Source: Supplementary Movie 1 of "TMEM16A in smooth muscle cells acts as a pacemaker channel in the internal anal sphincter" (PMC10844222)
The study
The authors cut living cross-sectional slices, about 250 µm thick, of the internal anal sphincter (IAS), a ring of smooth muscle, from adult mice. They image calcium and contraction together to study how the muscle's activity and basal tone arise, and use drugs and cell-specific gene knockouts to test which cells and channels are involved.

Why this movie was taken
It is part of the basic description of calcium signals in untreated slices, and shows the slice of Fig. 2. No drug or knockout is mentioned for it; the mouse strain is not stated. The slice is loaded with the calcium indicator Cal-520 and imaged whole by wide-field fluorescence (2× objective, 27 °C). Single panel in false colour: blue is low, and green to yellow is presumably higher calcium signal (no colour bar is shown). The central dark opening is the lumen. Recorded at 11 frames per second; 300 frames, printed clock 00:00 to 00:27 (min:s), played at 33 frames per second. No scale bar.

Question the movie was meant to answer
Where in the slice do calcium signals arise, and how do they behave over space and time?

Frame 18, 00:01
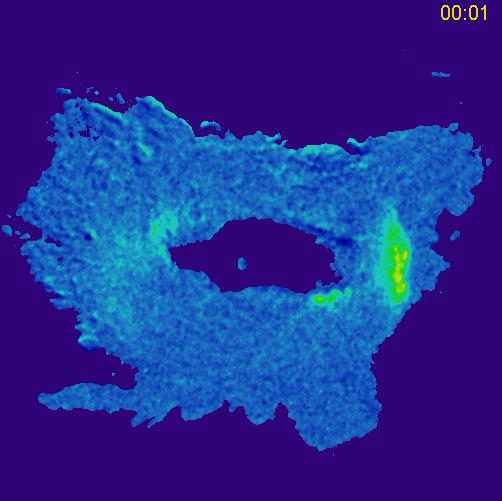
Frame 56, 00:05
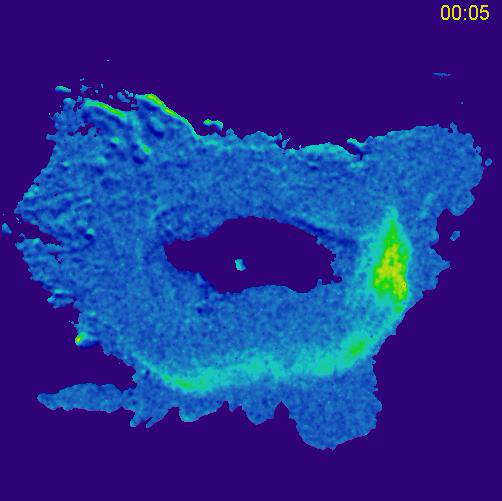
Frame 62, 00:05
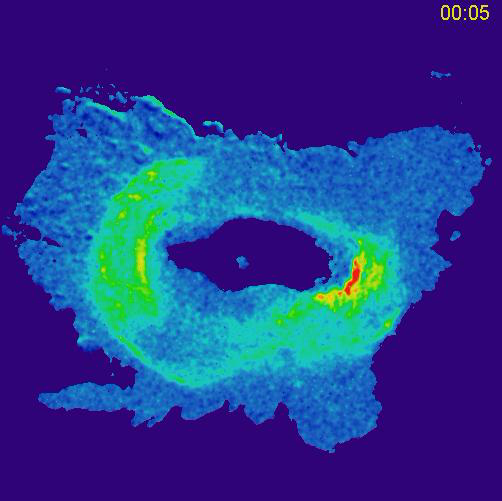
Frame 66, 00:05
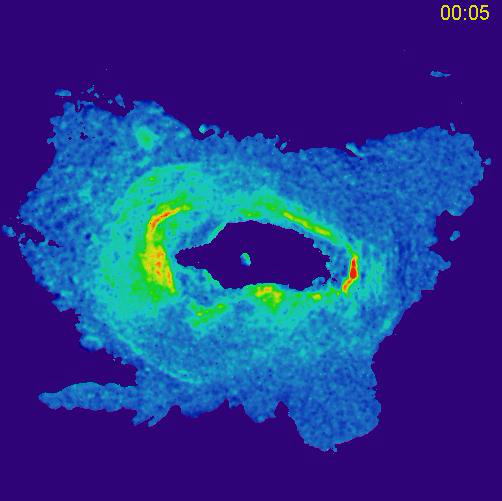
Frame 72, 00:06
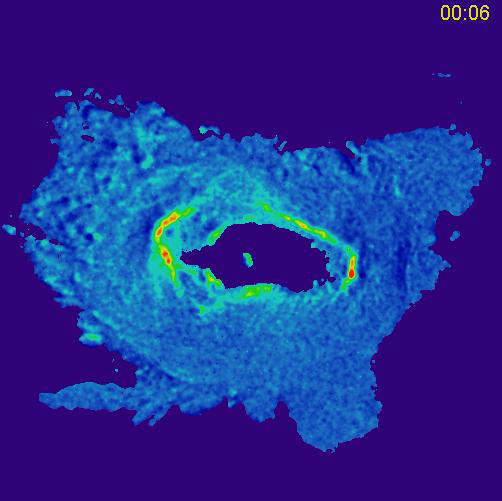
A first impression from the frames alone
How deeply the end bundle fires appears to depend on its timing relative to the long arc. Seen: the bundle fires mainly in its outer wall, with little intense inner strip, when the arc has faded or is clearing (frames 120-122, 154, 247-248). It has an intense inner strip when arc and bundle are active close together (frames 60-62, 94, 197, 223, 277). In frames 163-167 the inner strip ignites beside the refiring arc while the bundle's own outer wall is dark. Frame 26 is a weaker case, because the arc is only restarting. Inference: the inner strip may be a convergence site needing input from two segments, so relative phase would set how much of the wall thickness contracts.

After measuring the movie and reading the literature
Calcium waves crossed the wall alongside neighbouring waves
In one mouse anal sphincter slice, the lumen side of one end lit up strongly in six of nine calcium cycles, all six with a neighbouring wave rising just before it, while in the other three the wave faded part-way with no such neighbour; whether one causes the other is untested.

Two limits come first. No cut, block or second movie exists, so cause and repetition cannot be tested. And arc timing alone, the relation the first reader proposed, does not predict depth significantly (exact circular test p = 0.27).

The variation itself is real. The right end of this slice holds the outer-edge pacemaker the authors call P1. Of nine bundle events, six show a strong strip beside the lumen; in three (frames 119, 151, 249) the wave fades on its way in, although its outer-wall peak is as high as in the deep events. The mid wall differs too, so this is not only bright tissue pulled over the lumen edge. Contraction probably still inflates the strip, whose brightness correlates moderately with tissue motion (r = 0.54).

Arc timing fits some cycles. All four events nearly coinciding with the arc were deep, against two of five others (window chosen afterwards). But events 18 and 151 had almost the same arc phase and opposite outcomes. In event 18 the strip was half risen at 23.9, before the arc at 27.0.

Event 18 suggested a wider rule. A wave was coming along the upper rim from the left and reached the right end just before the strip rose. Measuring any neighbouring front, a rise was present in six of six deep events (0.17-0.45) and none of three shallow ones (0.06 or less), and it led the strip by 1.3-4.1 frames. This rule was made after seeing the exception. The regions adjoin the strip, so a generally larger wave could light both. The rim sometimes follows the strip instead. The ignitions at 164.9 and 273.4 did not cross from the outer wall at all. Only one clean case, arc 138, shows a lone arc wave failing to light the strip.

Mid-wall recovery interval, outer amplitude and lumen size did not separate the outcomes, though three shallow events give little power. A probable splice at 278-279 truncates the last event.

The paper already says that waves in this movie converge and make amplitudes variable. Fig. 2 draws the inward route and both routes into this end; Fig. 1e includes a shallow and a deep image; Fig. 3 makes no such comparison. I found no statement of depth against timing there, or in title-and-abstract searches. What is left is a small, unproven case of converging waves in one slice. Many cycles of raw, motion-corrected recording, with the arc and rim cut separately, would settle it.

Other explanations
1. One driver, variable size: in some cycles the whole right-end wave is larger, so rim, junction and strip all light without any summation. For: the neighbours adjoin the strip and several light together. Against: outer-wall peak does not predict depth, and event 18's rim wave came from the left. About 25%.
2. Strip driven mainly along the arc or rim, with the outer-wall wave a bystander. For: ignitions at 164.9 and 273.4. Against: continuous inward travel in events 55, 87, 182 and 217; arcs 138 and 289 lit no strip. About 20%.
3. Local recovery or refractoriness. Mid-wall intervals before shallow events are 31, 34, 32 frames; before deep events 36, 31, 36, 29, 26 (the value 36 before event 182 becomes 24 if a small peak at 167 is counted). No separation, but only three shallow events; longer memory not excluded. About 15%.
4. Contraction artefact at the lumen edge of a fixed-F0 ratio. It probably inflates strip height and tail, but the mid wall also changes. As sole cause about 5%; untested in raw, motion-corrected data.
5. Stretch: lumen area before the outer peak overlaps (shallow 0.885-0.948, deep 0.791-0.985). Below 5%.

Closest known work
Nearest: PMC10844222 (source; opened). Same: this slice, the outer-edge pacemaker, inward spread, converging waves and amplitude variability. Left as new: the measured split (3 of 9 waves fade in the wall, 6 of 9 deep) and its association with a neighbouring front in this one slice.

PMC7316801 (opened, keyword passages only): mouse sphincter ICC calcium; Type II cells lie through the wall thickness and neighbours are synchronised, with muscle as a possible bridge. Differs: cell scale, no radial failure or inter-pacemaker timing in the passages read.

Not opened, search openings only: PMC6169741 (gap-junction calcium waves in arteries), PMC11458798 (embryonic gut calcium waves), PMC4844698 (sphincter tone).

Seven searches found no direct match, but cover only titles and abstracts of open papers. Summation of converging waves and source-load limits are established in excitable tissue (general knowledge, not looked up).

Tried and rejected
- Arc phase alone: exact circular test p = 0.27; post hoc window p = 0.17.
- Strict arc-plus-bundle rule: broken by event 18 and by ignitions at 164.9 and 273.4 without prior new outer-wall firing.
- Outer amplitude, mid-wall recovery interval, lumen area: none separates the outcomes.
- Motion index: r = 0.54 with the strip over the movie, which counts against a pure calcium reading of strip height; its sharp peaks (62, 167, 271) do not match every deep event.
- My first draft used five arc waves as lone-arc failures. Arcs 113 and 241 belong to shallow bundle events, and arc 7 has no recorded history, so only 138 and 289 remain; at 289 the strip was still decaying, leaving 138 as the one clean case.
- Rim sampling missed the strip itself near 0 degrees; only the 30-120 degree samples were used for direction.
- Strip duration not scored: contraction contaminates it.

